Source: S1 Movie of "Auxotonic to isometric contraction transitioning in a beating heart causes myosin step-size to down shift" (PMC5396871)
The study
The authors image individual myosin motors in the heart ventricle of live transgenic zebrafish embryos, 3-4 days post fertilization, and use the emission of a single fluorescent tag to follow the orientation of the myosin lever-arm. Tricaine is used to slow the heart to 50-60 beats per min or, at a higher dose, to stop it briefly (relaxed muscle).

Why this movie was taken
It is one of four example recordings of single-myosin candidates. The tag is photoactivatable GFP on human cardiac regulatory light chain (HCRLC-PAGFP), expressed in the heart; brighter pixels mean more detected fluorescence. Excitation is highly inclined (HILO) laser illumination. The greyscale square is an 11x11 pixel EMCCD camera crop around one candidate; the slider and buttons are playback controls, not data. Images were acquired at 10 frames per second. Pixel size and a clock are not given, and the caption does not say whether this heart is beating or stopped.

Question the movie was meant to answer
How does the fluorescence in this small patch change over time, and does it behave as expected for a single fluorescent molecule?

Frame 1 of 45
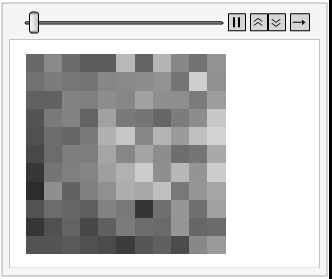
The patch lies in the ventricle wall of a living zebrafish embryo, where cardiac myosin in the sarcomeres pulls on actin. Each myosin head binds actin, and as it releases the products of ATP hydrolysis its lever-arm swings, moving the thin filament; fresh ATP then detaches it. The regulatory light chain wraps the lever-arm near its junction with the tail, so HCRLC-PAGFP should turn with the arm. The GFP chromophore absorbs and emits like a tiny dipole, so rotation can change both the light detected and its pattern across neighbouring pixels. Sparse photoactivation is meant to light up one tag among many dark ones, and a single tag should eventually bleach in one abrupt step.

At the start, no molecule stands out as an isolated spot. Moderately raised signal near the centre could include an activated tag, but equally bright pixels lie along one flank, and the signal falls off toward the opposite side and a neighbouring edge. That uneven floor is probably out-of-focus tagged myosin plus tissue autofluorescence, while the pixel-to-pixel scatter fits few photons and camera noise. One frame cannot reveal lever-arm orientation, molecule number or whether the muscle is contracting; the test is how the central signal changes over time.

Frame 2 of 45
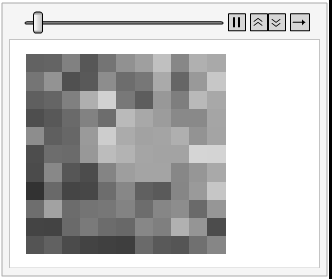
The myosin in this patch shows no resolvable change over this tenth of a second. Most of the brightest single pixels have changed places, as expected when each collects few photons, whereas a molecule's emission should spread over several neighbouring pixels. The central signal now looks more continuous and sits slightly nearer one edge, which could be an activated HCRLC-PAGFP tag. That shift is no larger than the scatter, however, so it is not evidence of a lever-arm rotation or of a tag switching on.

The brighter flank and darker opposite side persist, supporting a diffuse background from tissue and out-of-focus tags. At 50-60 beats per minute, this interval would cover only about a tenth of a beat, so the steady gradient cannot tell a stopped heart from a beating one. In other myosin studies the power stroke takes milliseconds, so one exposure could blur a complete swing.

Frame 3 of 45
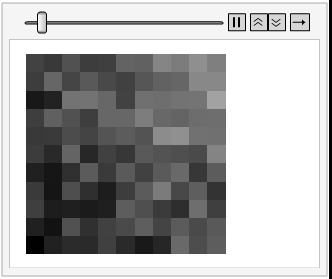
The patch loses fluorescence abruptly, within a tenth of a second, but the loss reaches too far to be one HCRLC-PAGFP tag bleaching. A single chromophore going dark should empty only the few pixels its emission covers, yet even the dim corner far from the centre darkens. Some shared cause must act on the tissue: probably the ventricle wall moved relative to the inclined light or focal plane, many background tags bleached, or the excitation changed. Contraction would explain such motion, but one drop does not show that this heart is beating.

The centre seems to lose more than most of its surroundings, and the continuous raised signal seen there a frame ago has broken up. A tag may therefore have bleached, blinked or turned to an orientation that sends less light to the camera, on top of the general loss. If the central signal returns, permanent bleaching is ruled out; if the whole patch returns with it, tissue motion or illumination becomes likelier. The brighter flank survives, so the diffuse background is weakened, not gone.

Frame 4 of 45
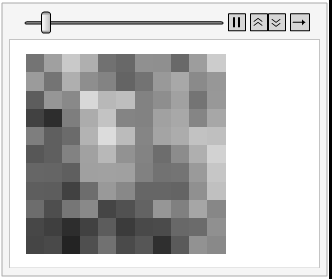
The ventricle tissue regains its fluorescence within a tenth of a second, and even the dim corner brightens, so the earlier loss was not lasting bleaching of many background tags. Tissue moving through the inclined light or focal plane, or a flicker in excitation, now explains the dip better. A dip and return fit a small part of a beat at 50-60 per minute, but only a repeat at that interval would point to contraction.

Near the centre, a connected ridge several pixels long now stands out from its immediate neighbours. An HCRLC-PAGFP tag could produce this if it recovered from a dark state, was newly activated or returned to focus. If the central signal before the dip was a tag, it may be the same one. The elongation could come from a tilted dipole, motion during the exposure or more than one tag, so it is not a lever-arm reading. The equally bright flank keeps a single molecule unproven.

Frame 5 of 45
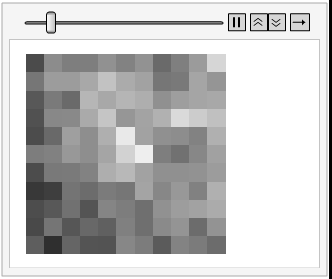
An HCRLC-PAGFP tag at the centre of the patch is now a more convincing candidate. The signal has gathered into a compact cluster of touching pixels that outshines the bright flank for the first time in these notes, as expected if one small emitter rises above diffuse background. Overall illumination cannot explain this alone, because the edge of the flank dims as the centre gains.

The peak lies one or two pixels from the middle of the previous ridge, on the side toward the flank. The tissue between centre and flank also brightens modestly, so slight movement of the ventricle wall may have shifted the tag or brought it into better focus. Lever-arm rotation could also redistribute the emission, but photon noise in so few pixels could mimic it. A cluster that persists here and then vanishes in one step would support a single molecule.

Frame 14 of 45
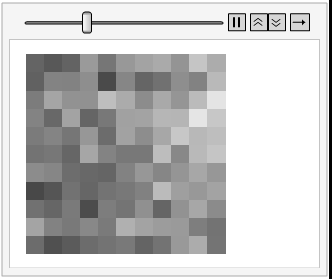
The candidate HCRLC-PAGFP tag at the centre has been lost and regained once and is now lost again, this time alone. Soon after the last note the cluster broke up and the whole ventricle patch darkened by about two-fifths for one exposure, the second such dip, 0.4 seconds after the first. One exposure later the tag was back as the strongest compact cluster yet, so that loss was not bleaching.

The light then spread toward the flank, weakened, gathered again and stretched into a slanting ridge, which vanished within a tenth of a second. The present loss is local: the flank stays bright and the formerly dark side has brightened. Dimmer excitation cannot do that, so the ventricle wall has probably moved, carrying the tag sideways or out of focus, although bleaching or blinking at this moment would look similar.

The ridge could be one tag smeared by motion during the exposure, or several tags along a myofibril; a lever-arm turn alone would probably not stretch it so far. Dips 0.4 seconds apart are too close to be single beats at 50-60 per minute.

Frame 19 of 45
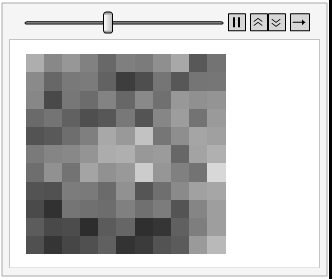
The central HCRLC-PAGFP candidate comes back, so its earlier loss was not permanent bleaching of a lone tag. A faint patch gathers over about three-tenths of a second into a compact cluster nearly as strong as the best so far, peaking at the very centre. One tag leaving a dark state or returning to focus could explain this, but so could activation of a second tag nearby.

The whole ventricle patch, flank included, then darkens within a tenth of a second and is bright again by the next exposure. This is the third such dip. It comes 0.4 seconds after the local loss of the tag, the same spacing as between the first two dips, so the local losses and the patch-wide dips may be one repeating event caught at different moments. Repeated movement of the ventricle wall would explain that, and would be faster than one movement per beat at 50-60 per minute.

The centre recovers as a broader, weaker glow, about as bright as the flank's edge. The tag may still be partly out of focus or emitting less. A signal that moving tissue can remove does not yet establish a single molecule.

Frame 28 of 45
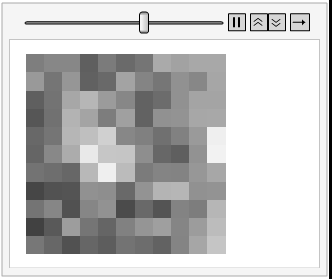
The central HCRLC-PAGFP candidate goes dark and returns twice, and the losses now look regular. First its light spread toward the flank and the whole ventricle patch darkened for one exposure, 0.4 seconds after the previous dip; a compact cluster was back a tenth of a second later. That cluster stretched into a slanting ridge and then vanished locally, 0.3 seconds after the dip, while the flank stayed bright and the usually dim side brightened.

The tag then returned through a faint glow to a broad, strong cluster. The dips and local losses so far fit multiples of about 0.37 seconds, roughly 160 per minute. Random blinking should not keep such time, and uniform dimming of the light cannot brighten one side, so the ventricle wall probably carries the tag away and back. That is about three times the stated heart rate, so it could mean a poorly slowed heart or several wall movements per beat.

The cluster has since moved slightly away from the flank, which suits tissue displacement at least as well as lever-arm rotation. No loss so far lasts, so none is single-step bleaching.

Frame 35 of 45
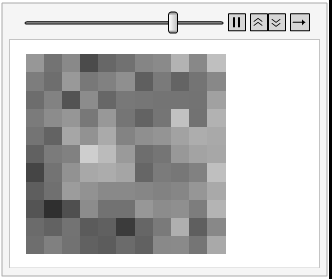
The central HCRLC-PAGFP candidate survives two more patch-wide dips, 0.4 seconds apart, and then weakens on its own. After the first dip it returned within a tenth of a second as a slanting ridge beside a bright flank and broadened into a strong cluster. Candidate, flank and background then all darkened for one exposure, and the tag returned as a short, branched bright patch. Neither dip bleached it.

Both dips keep the rhythm of about 0.37 seconds. In each, the tissue background keeps more than half its light, whereas the tag's light above background is gone altogether. Uniformly weaker excitation should leave a dimmer tag still standing out, so movement that takes the tag out of focus or away is likelier.

A tenth of a second after the branched patch, the centre has dropped to a weak glow while the surrounding tissue stays at its usual level. This fading comes between the losses expected from the rhythm, so it may be a separate event: partial dipole reorientation, blinking, slow defocus, or the loss of one of several tags. Its meaning depends on whether the former brightness returns.

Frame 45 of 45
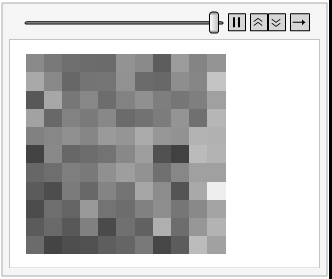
The central HCRLC-PAGFP candidate keeps disappearing and returning in the same rhythm, but it returns weaker. At the start of this interval its light was gone from the centre while tissue toward the flank brightened, as if the wall had carried it that way, and the patch then dimmed slightly. A modest cluster came back, was lost again about 0.35 seconds after the first loss with partial dimming of the patch, and returned as a weak glow and then a slanting ridge. The whole patch then darkened for a tenth of a second, leaving a pit at the centre.

A lone tag going dark should only uncover the background, so a pit below its surroundings again suggests movement of the ventricle wall, although uneven excitation remains possible.

Tissue and flank recover, with only a weak central glow. Between losses the centre now rises about 40% less above background than it did over the first three seconds, while the flank has dimmed by only about 6%. One of several tags may have bleached, or a single tag may have turned or drifted partly out of focus. The patch does not by itself prove one molecule or report lever-arm rotation.

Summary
In the ventricle wall, myosin heads use ATP to swing their lever-arms and pull on actin. The regulatory light chain should turn with the lever-arm, so HCRLC-PAGFP could report its orientation. This patch instead shows a tag candidate that regularly disappears and returns over diffuse fluorescence, probably from out-of-focus tags and tissue.

The first frame is 0 s. The whole patch dimmed to about three-fifths for one exposure at 0.2, 0.6, 1.7, 2.1, 2.8, 3.2 and 4.3 s. The centre alone was lost, with little or partial dimming elsewhere, at 1.3, 2.4, 3.5-3.6 and 3.9 s. All these events fit one rhythm of 0.37 s; in the only skipped cycle, near 1.0 s, the centre merely weakened.

The cycle has a repeatable order. Light spreads from the centre toward the flank, the patch darkens, a weak glow returns, and a compact cluster forms again. From 3.4 s the cluster returns weaker.

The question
The movie largely answers how the patch changes: the central light is either at background or clearly above it, and it switches in a rhythm of about 162 per minute over a lasting bright flank. The losses probably come from moving tissue, not from blinking or bleaching, because they keep time, tissue toward the flank brightens just before them, and in the dips the tag's light vanishes while the background keeps more than half of its own. Uniformly dimmer excitation would leave the tag visible.

It does not establish single-molecule behaviour. In the same group's zebrafish skeletal muscle work, single tags were accepted by their quantized activation and bleaching back to background [PMC4892436]. Here no activation is seen, every full loss is reversed, and the one lasting change is a drop of about 40% to a level still above background. That could be one of several tags bleaching, but also defocus or reorientation of one tag. Lever-arm rotation cannot be separated from motion and photon noise.

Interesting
1. The rhythm is about three times the stated slowed heart rate but within the range of unslowed hearts: about 120 per minute in the same group's embryos [PMC4892436] and about 210 at 28 °C three days after fertilization [PMC7005164]. Another example recording, S2, also dips regularly, every 0.46 s if its frame rate is the same; S3 and S4 show no detectable rhythm. Differing periods and flat recordings argue against a fixed flicker of laser or camera. A poorly slowed heart, or three wall movements per beat near 54 per minute, would fit. I am confident of the spacing, fairly confident of tissue motion, and unsure which. Brightfield imaging of the same heart, beating and stopped, would decide.

2. Just before each dip the centre fades and the tissue between centre and flank brightens. The tag may be displaced toward the flank before it leaves focus, and the slanting ridges may be one tag smeared during an exposure or several along a myofibril. Confidence is moderate for displacement, low for the ridges. A sarcomere label such as tagged α-actinin, imaged faster, would show both.

3. Between losses the central excess is steady for about 3.4 s, then about 40% lower for the last second, while the flank falls only about 6%. The change looks abrupt, but few exposures follow it. Bleaching of one of two or more tags, slow defocus or a new dipole orientation could explain it. A longer recording, sorted by phase of the heartbeat and ending in bleaching to background, would tell them apart.

